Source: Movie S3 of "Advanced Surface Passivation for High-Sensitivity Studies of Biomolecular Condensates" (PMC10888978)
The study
The authors coat hydrophobic glass with the surfactant Pluronic F127 and test it as a surface for biochemical and imaging work on phase-separated protein droplets (condensates). This is a cell-free system of purified recombinant proteins.

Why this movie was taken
To follow single polySIM molecules in condensates of the engineered multivalent proteins polySUMO and polySIM, held on the glass by biotin-NeutrAvidin anchors. For tracking, 0.1% of the polySIM carries Atto 647N. Imaging is by HILO at 50 Hz; the legend says playback is ten times actual speed. Spots were linked with TrackMate, keeping tracks of at least 6 detections. The blue signal is presumably background-subtracted fluorescence and the cyan lines the computed tracks; no colour key is given. Single panel, several condensates; no printed clock or scale bar.

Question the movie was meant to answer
Where in the condensates are individual polySIM molecules detected, and how do they move?

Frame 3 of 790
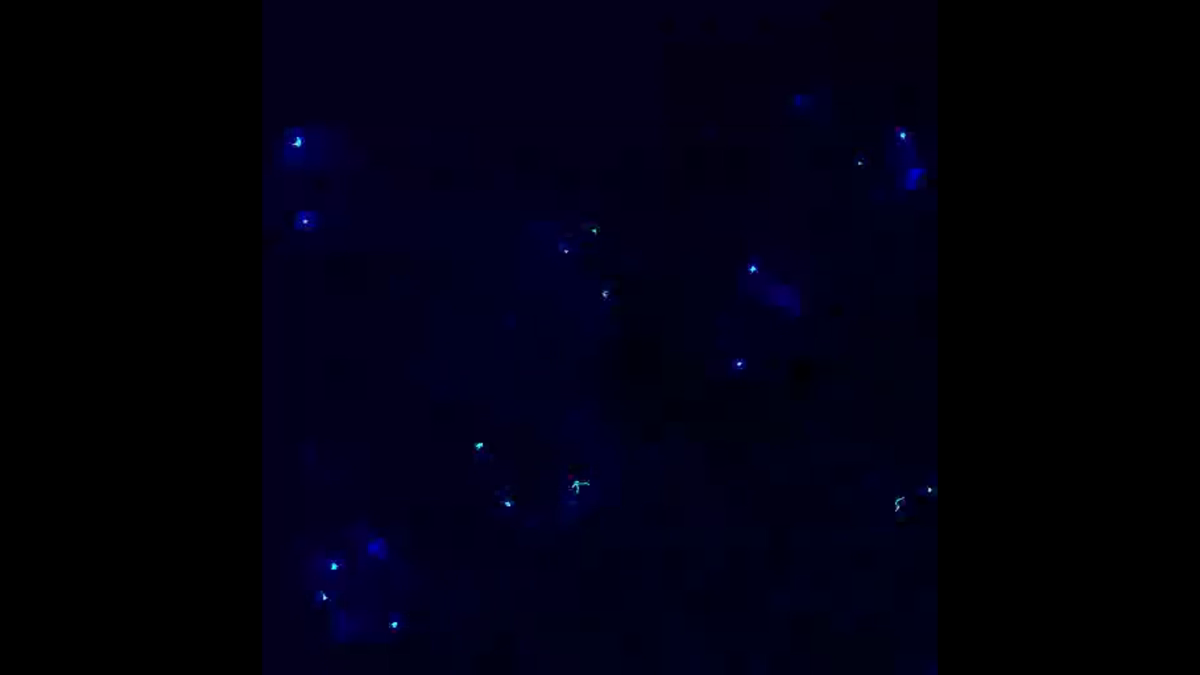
Purified polySUMO and polySIM are held together here as a liquid network: each chain carries repeated SUMO domains or SUMO-interacting motifs, and many weak, reversible SUMO–SIM contacts condense them into dense droplets. A chain bound at several sites should move slowly, because it advances only as individual contacts let go and re-form. Pluronic F127 on the hydrophobic glass is meant to block nonspecific sticking, while biotin–NeutrAvidin anchors hold the droplets still, so that displacement of a spot reports molecular rather than droplet motion. With only 0.1% of polySIM carrying Atto 647N, the experiment asks where single molecules reside and how freely they move.

At the start, labelled polySIM is sparse, with fewer than twenty tracked spots, some loosely grouped, as toward the lower left. The condensates themselves are not outlined, so these groups only suggest which molecules share a droplet. Most molecules have compact, knot-like tracks, consistent with confinement by the network or binding near the surface. Two have more extended paths, one below the centre and one near the right edge, so mobility already looks uneven. Faint diffuse patches without tracks are probably out-of-focus or fast-moving polySIM. A single frame cannot separate slow diffusion from immobility plus localization error.

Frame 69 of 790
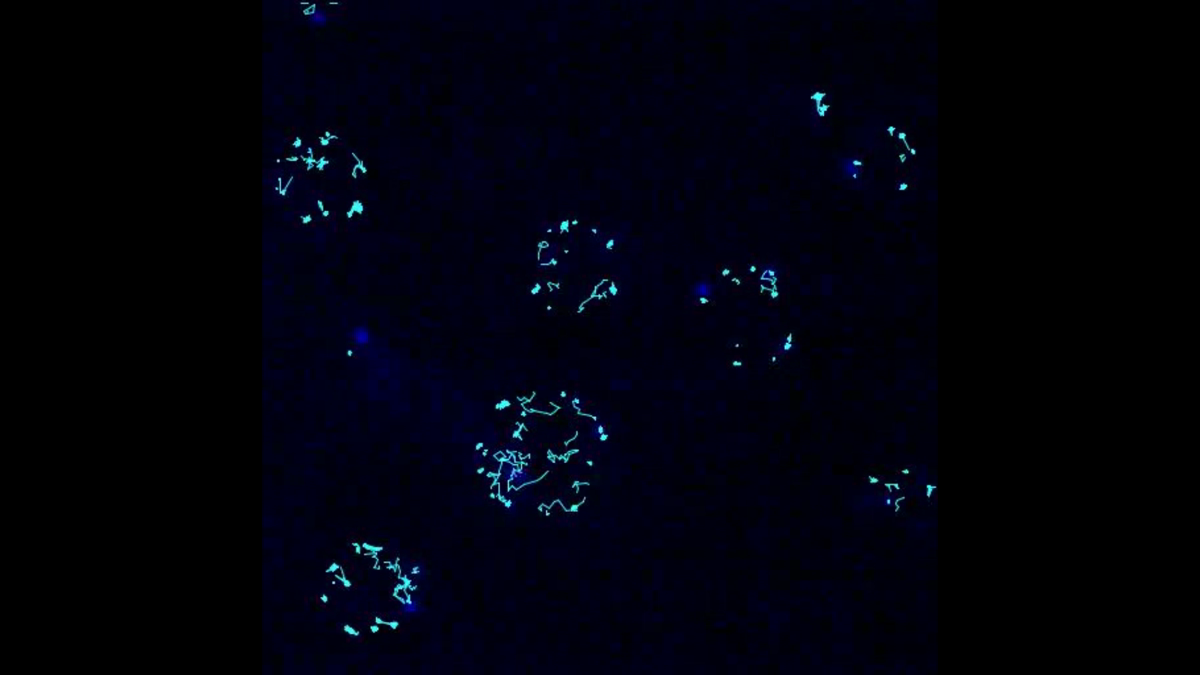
Labelled polySIM molecules are now mapping out the droplets, and most of them lie at the edges. Finished tracks stay on screen, so the growing number records successive visits, not a rise in polySIM. By now the tracks trace at least five rounded outlines, confirming that the early lower-left group shared one droplet.

Mobility differs with place. Many rim molecules leave compact knots, while in the largest droplet, below the centre, a molecule wanders through the interior and several others later take long paths there. Some rim molecules also travel, so the edge is not uniformly immobile. Probably polySIM is held at the droplet boundary or where it meets the coated glass, while interior chains hop between SUMO partners. Alternatively, interior molecules may leave the focal plane or move too fast for six linked detections.

Between droplets tracks are rare, as expected if polySIM partitions strongly and the Pluronic resists adsorption, though the same filter hides fast free molecules.

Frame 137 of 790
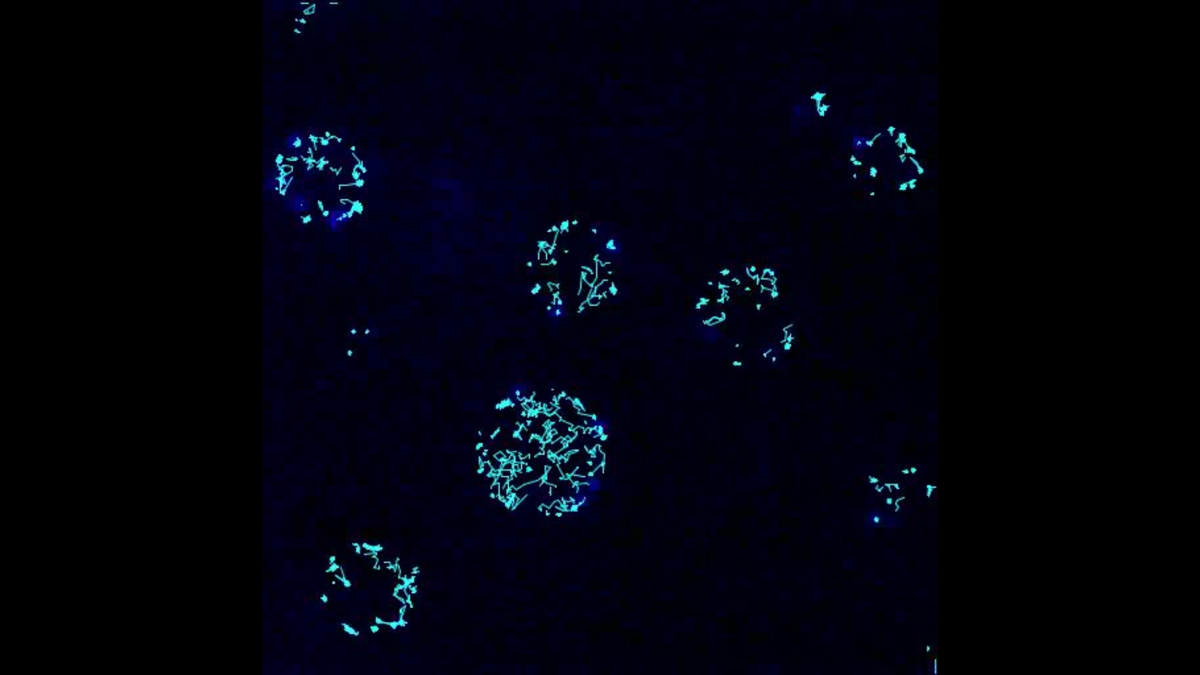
Labelled polySIM now samples the whole cross-section of the largest droplet, so the edge preference I described no longer holds there: its once sparse middle has filled with long, crossing paths. Probably these chains explore a continuous liquid network, releasing and re-forming SUMO contacts without leaving the dense phase, since their paths end at the same round boundary.

The droplet just above the centre also gains long interior paths, but only on one side. The lower-left droplet adds mainly rim visits and keeps an empty middle. This may reflect where the HILO sheet and focal plane cut each droplet, or chance with so few labels, rather than different networks.

New tracks fall within the earlier outlines, so the anchors appear to hold the droplets still. Outside them, two new compact spots join an older one at the left, suggesting stuck polySIM or a tiny condensate; a faint blur preceded one, perhaps a molecule settling into focus.

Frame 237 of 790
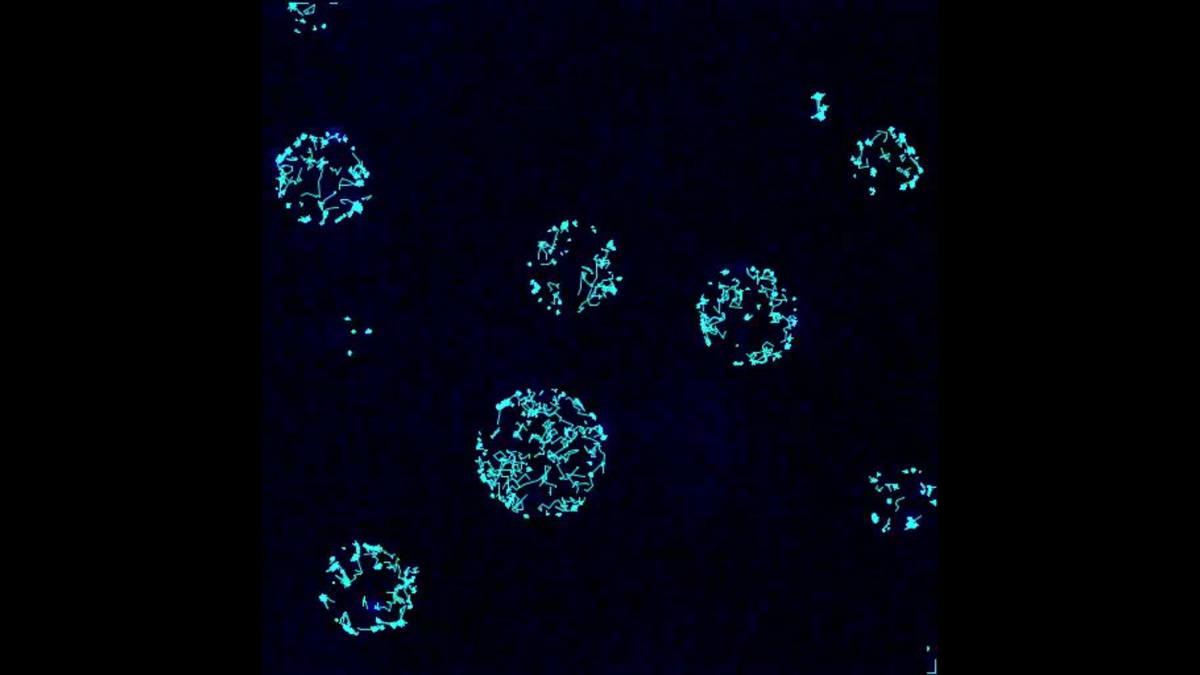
PolySIM at the droplet boundary is held at some sites and moves at others. In the droplet right of centre, a molecule settles low on the left edge and leaves a compact spot for several frames. A second track then starts farther up the same edge and the gap between them fills along the curved rim, before tracks there also extend inward. The rim line is thus built from more than one track; the authors' companion movies of this field, which draw immobile and mobile tracks separately, both contribute to it. Probably mobile chains stay inside the dense phase by exchanging SUMO partners, with the interface turning them sideways or inward, while others stay bound at fixed sites. In postsynaptic-density condensates, single molecules likewise switch between confined and mobile states (PMC10264073).

Interior access is also not unique to the largest droplet: long paths now cross the upper-left droplet's middle, and the lower-left droplet's middle, which I called empty, has been visited. This favours sparse sampling over an excluded core, although edge visits still dominate there. The largest droplet's core, already well sampled, gains little.

A fourth compact spot joins the small left-hand group. Repeated arrivals favour a tiny condensate or a sticky patch of glass over one stuck molecule.

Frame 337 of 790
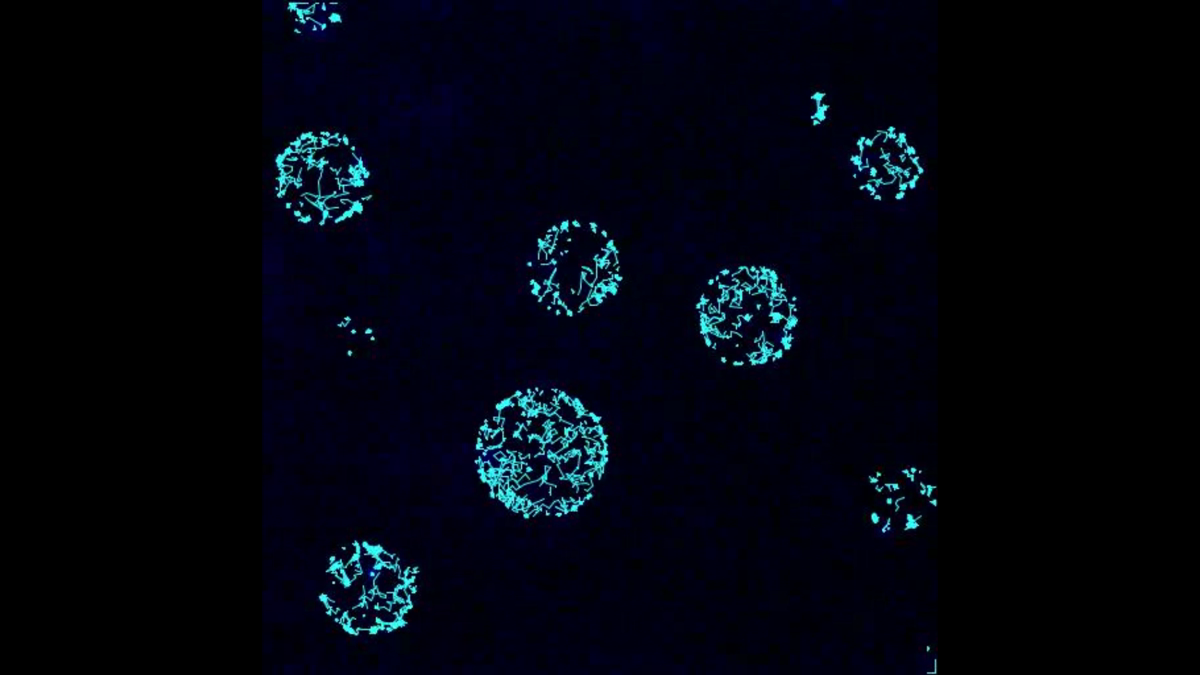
PolySIM is still caught disproportionately at droplet boundaries: about 54% of the new track pieces lie in the outer fifth of the droplet radius, which is only about 36% of the area. The excess comes mainly from molecules that hardly move. In the authors' companion movies of this field, about 73% of new immobile pieces lie in that zone, but only about 42% of new mobile ones. The droplet just above the centre gains visits along its top and bottom edges while its middle stays nearly empty. The largest droplet adds tracks along both its left and right sides and few in its core, and the small upper-right droplet closes its lower rim after a blur lingers there. Probably some chains bind more strongly or turn over more slowly at the interface. If the optics merely favoured edges, mobile tracks should be enriched there as strongly, although chains moving in depth along a steep side wall could look immobile.

The core is accessible to mobile chains: long paths cross the middles of the lower-left and small upper-right droplets, and new paths reach inward in the droplet right of centre. The small left-hand group gains more spots spread over an area, which favours a small condensate or patch over one binding site. Old tracks never fade, so the real sign that anchoring persists is that new rim tracks still land on the same circles.

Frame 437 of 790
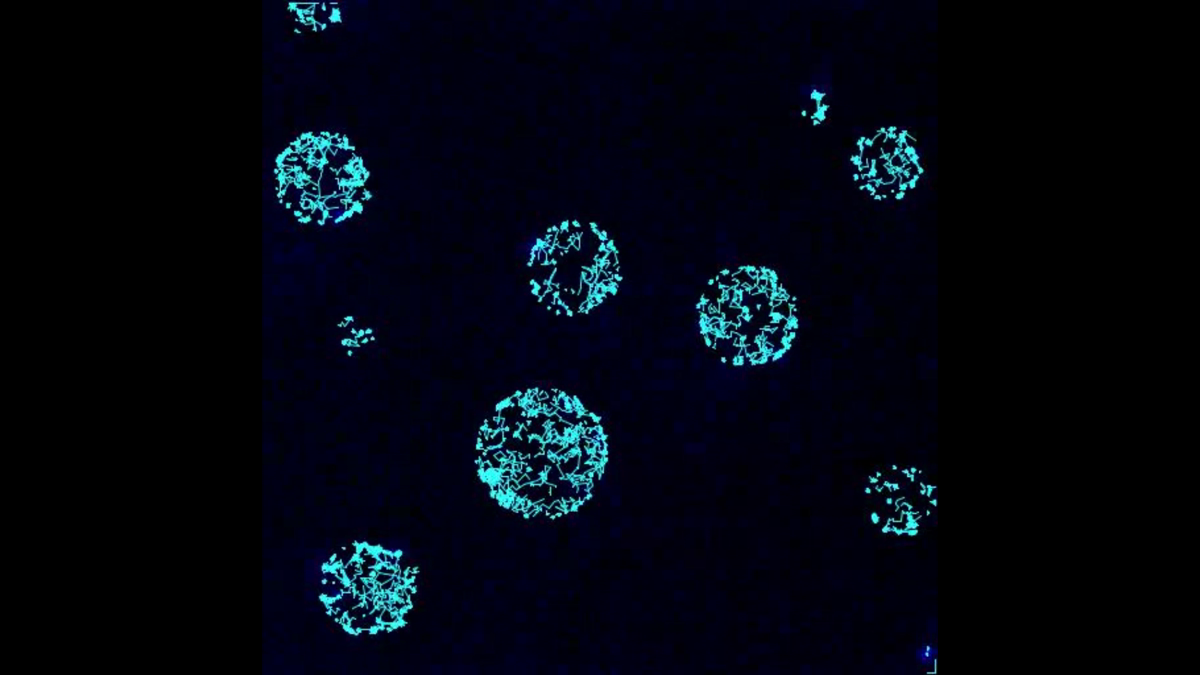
PolySIM now roams the core of the lower-left droplet. Long, crossing paths accumulate stepwise through its centre and right half until tracks cover about half of the core, twice the earlier share, and it resembles the largest droplet. The upper-left droplet's core fills too. A few labels, perhaps one long-lived fluorophore, could draw much of this mesh, so it shows an accessible liquid interior, not a change in the network. Nor does it remove the rim preference: in the companion movies nearly all the new core coverage belongs to mobile tracks, while immobile ones still land mainly at the rims. The two motions therefore seem to have different places, with chains that exchange partners readily found throughout and chains held fast found near the surface. The droplet just above the centre keeps a largely empty middle despite a new short path near its top, so geometry, focus or chance remains plausible there.

In the largest droplet, polySIM lingers at the lower-left edge: a dense knot builds within part of this interval. It is drawn among the mobile tracks in the companion movies, so it is not simply a molecule frozen at one point. Probably one chain makes many small moves there while bound by several SUMO contacts or held near the glass; repeated arrivals at one site could look the same.

The small left-hand group gains a zigzag path among its compact spots. Movement within the patch favours a small condensate over purely stuck protein.

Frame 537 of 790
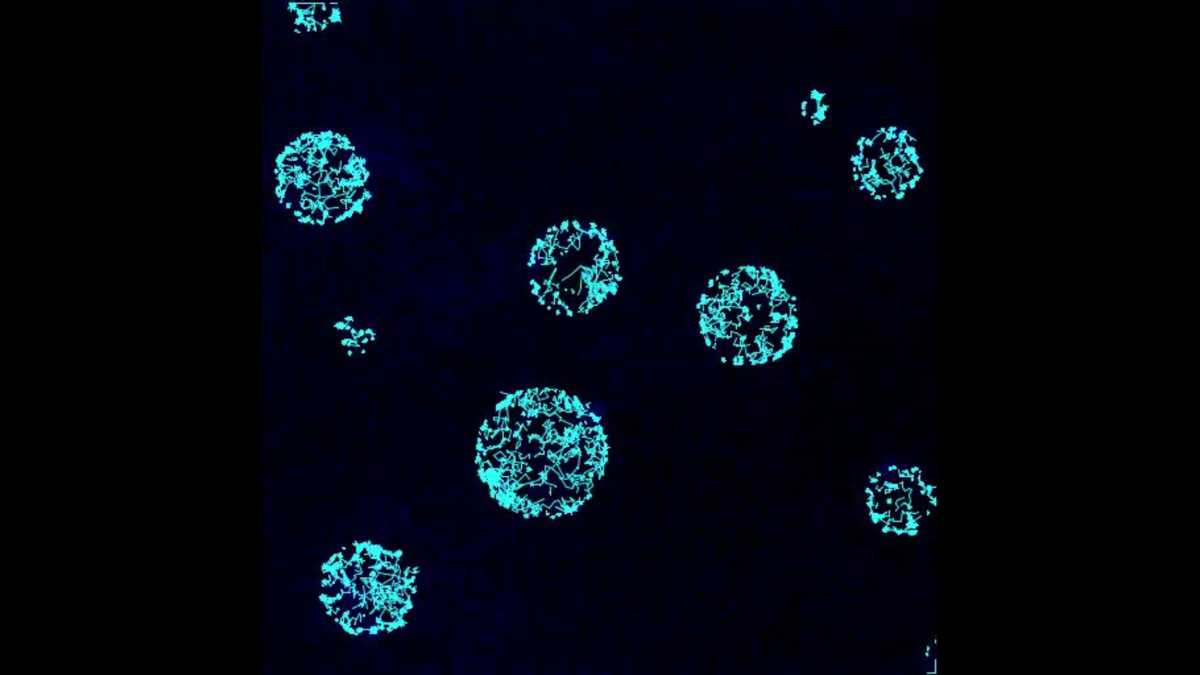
PolySIM now reaches the middle of the droplet just above the centre, the core that had stayed emptiest. Late in the interval an unusually long, straight step appears there, running from the right-hand tracks past the centre toward the lower left and ending short of the opposite rim; its length is about half the droplet's radius. The core is therefore probably not closed to polySIM, though its upper part is still untouched. A chain briefly holding few SUMO contacts could move that far between detections, but TrackMate joining two different molecules would draw the same line.

A similar straight segment projects just outside the largest droplet's upper-left rim. It is a visible exception to my earlier statement that paths end at the boundary, and could be a chain leaving or entering the dense phase, or another linking error.

The right-edge droplet gains visits along its left and upper rim and inside, and the upper-left droplet's middle fills further. In the small left-hand group, polySIM signal returns twice to the upper-left part, where a compact knot thickens, so retention there coexists with the earlier zigzag movement. Apart from that one segment, new rim tracks still land on the same circles, so the droplets have not drifted.

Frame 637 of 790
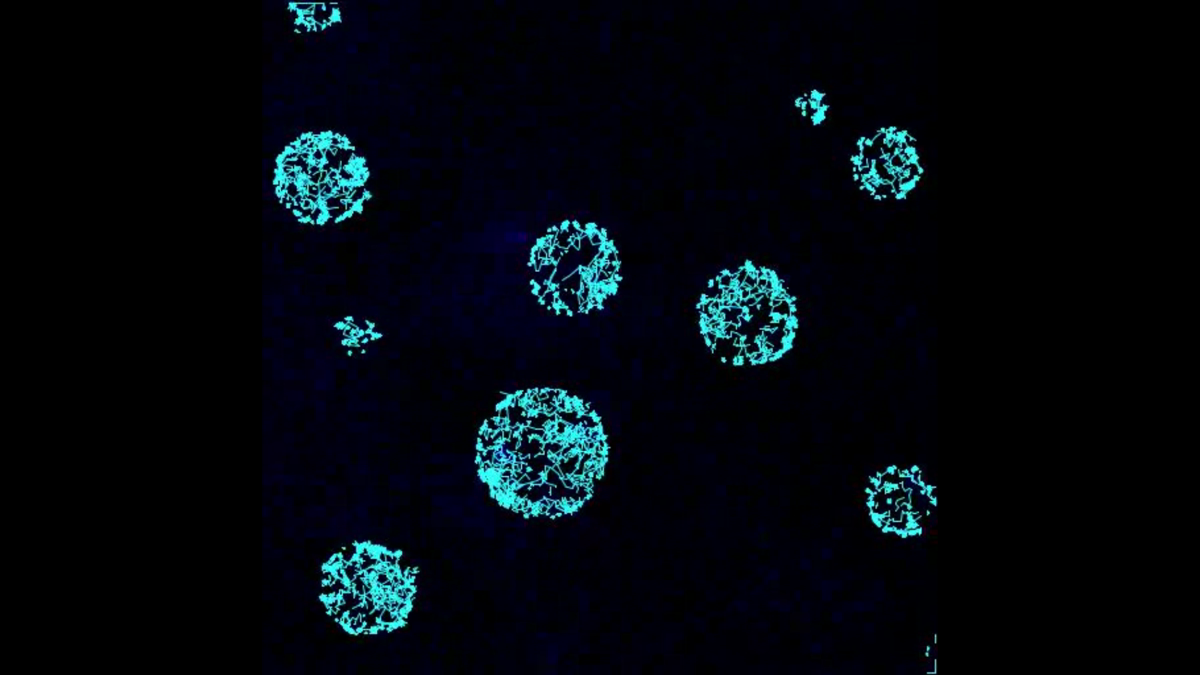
PolySIM moves through the small left-hand group in one short burst: early in the interval, with fluorescence present there, new paths join its separate spots and extend its right side, then nothing is added. That one episode, from one or a few labels, strengthens the case for a tiny condensate over protein stuck on glass. The small upper-right group also extends leftward in steps, so its sampled outline was incomplete and the gain need not mean growth.

The largest droplet gains most new track, in a broad belt between core and rim, as expected of chains exchanging partners throughout a liquid network. In the droplet right of centre, a blur near the top accompanies a new knot slightly beyond the former outline, while the upper interior fills with connected paths. The rest of the rim stays put, so polySIM probably reached a thin, previously unsampled edge, though a brief bulge or localization error is possible. The upper-left droplet gains visits mainly at its lower edge and in its core, and the droplet just above the centre still has a sparse middle.

Late in the interval the faint background between droplets drops within a few frames, and new tracks start to come more slowly. Bleaching of Atto 647N alone should be gradual, so a change in illumination, focus or image processing may contribute; the droplets themselves show no change.

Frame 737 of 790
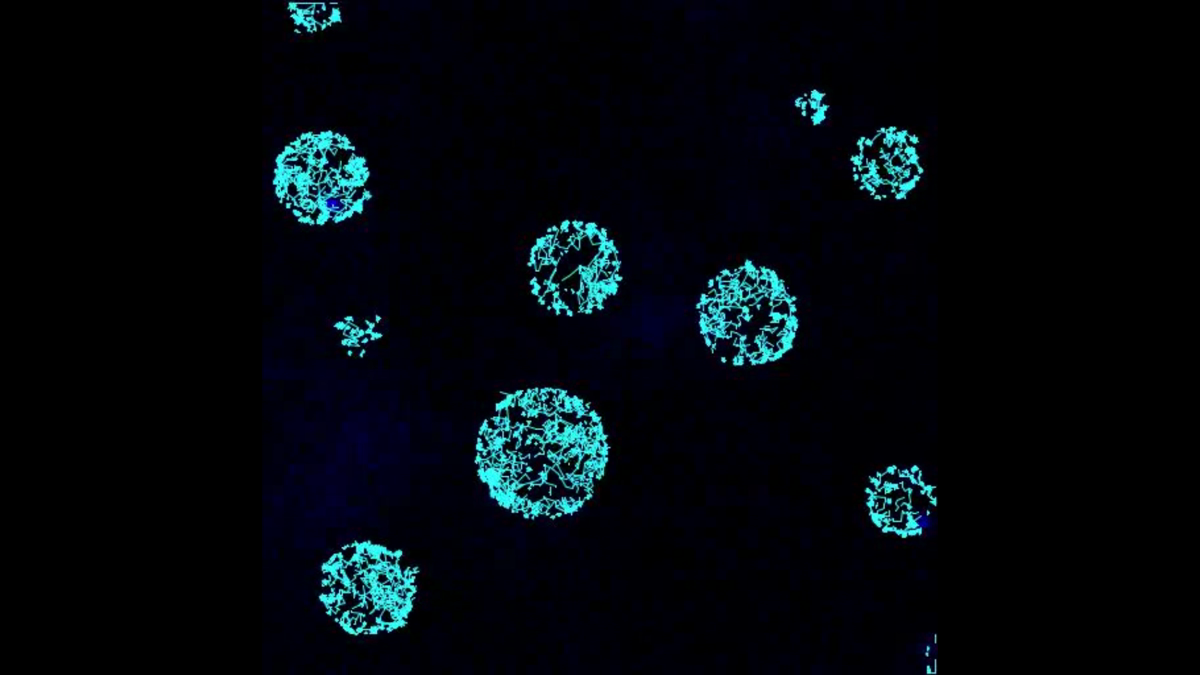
Fewer labelled polySIM molecules are now seen, so the droplets' track maps change slowly. About 50 new track pieces appear in these hundred frames, against about 125 in the previous hundred, and roughly two to three fluorescent spots are visible in the droplets at a time, against about six before the background dropped. Overlap with old tracks could hide new paths but not remove the spots themselves. Bleaching of Atto 647N probably contributes, though the earlier abrupt dimming means that a change in imaging could also lower detection. It is not evidence that polySIM has left the droplets or stopped moving.

The clearest addition outside the large droplets is a compact spot at the upper-right edge of the small left-hand group, after a faint blur beside the group earlier in the interval. Another separate site fits a tiny condensate capturing polySIM, though a sticky patch of glass remains possible. Larger droplets still gain short paths, including at the lower right of the droplet right of centre and the left side of the right-edge droplet.

By the end, bright labels sit within the lower part of the upper-left droplet and at the lower-right rim of the right-edge droplet, so polySIM is detectable in both interior and edge at nearly the same moment. Faint hazes between droplets come and go without compact tracks, probably free or out-of-focus molecules. The droplet just above the centre keeps its sparse middle.

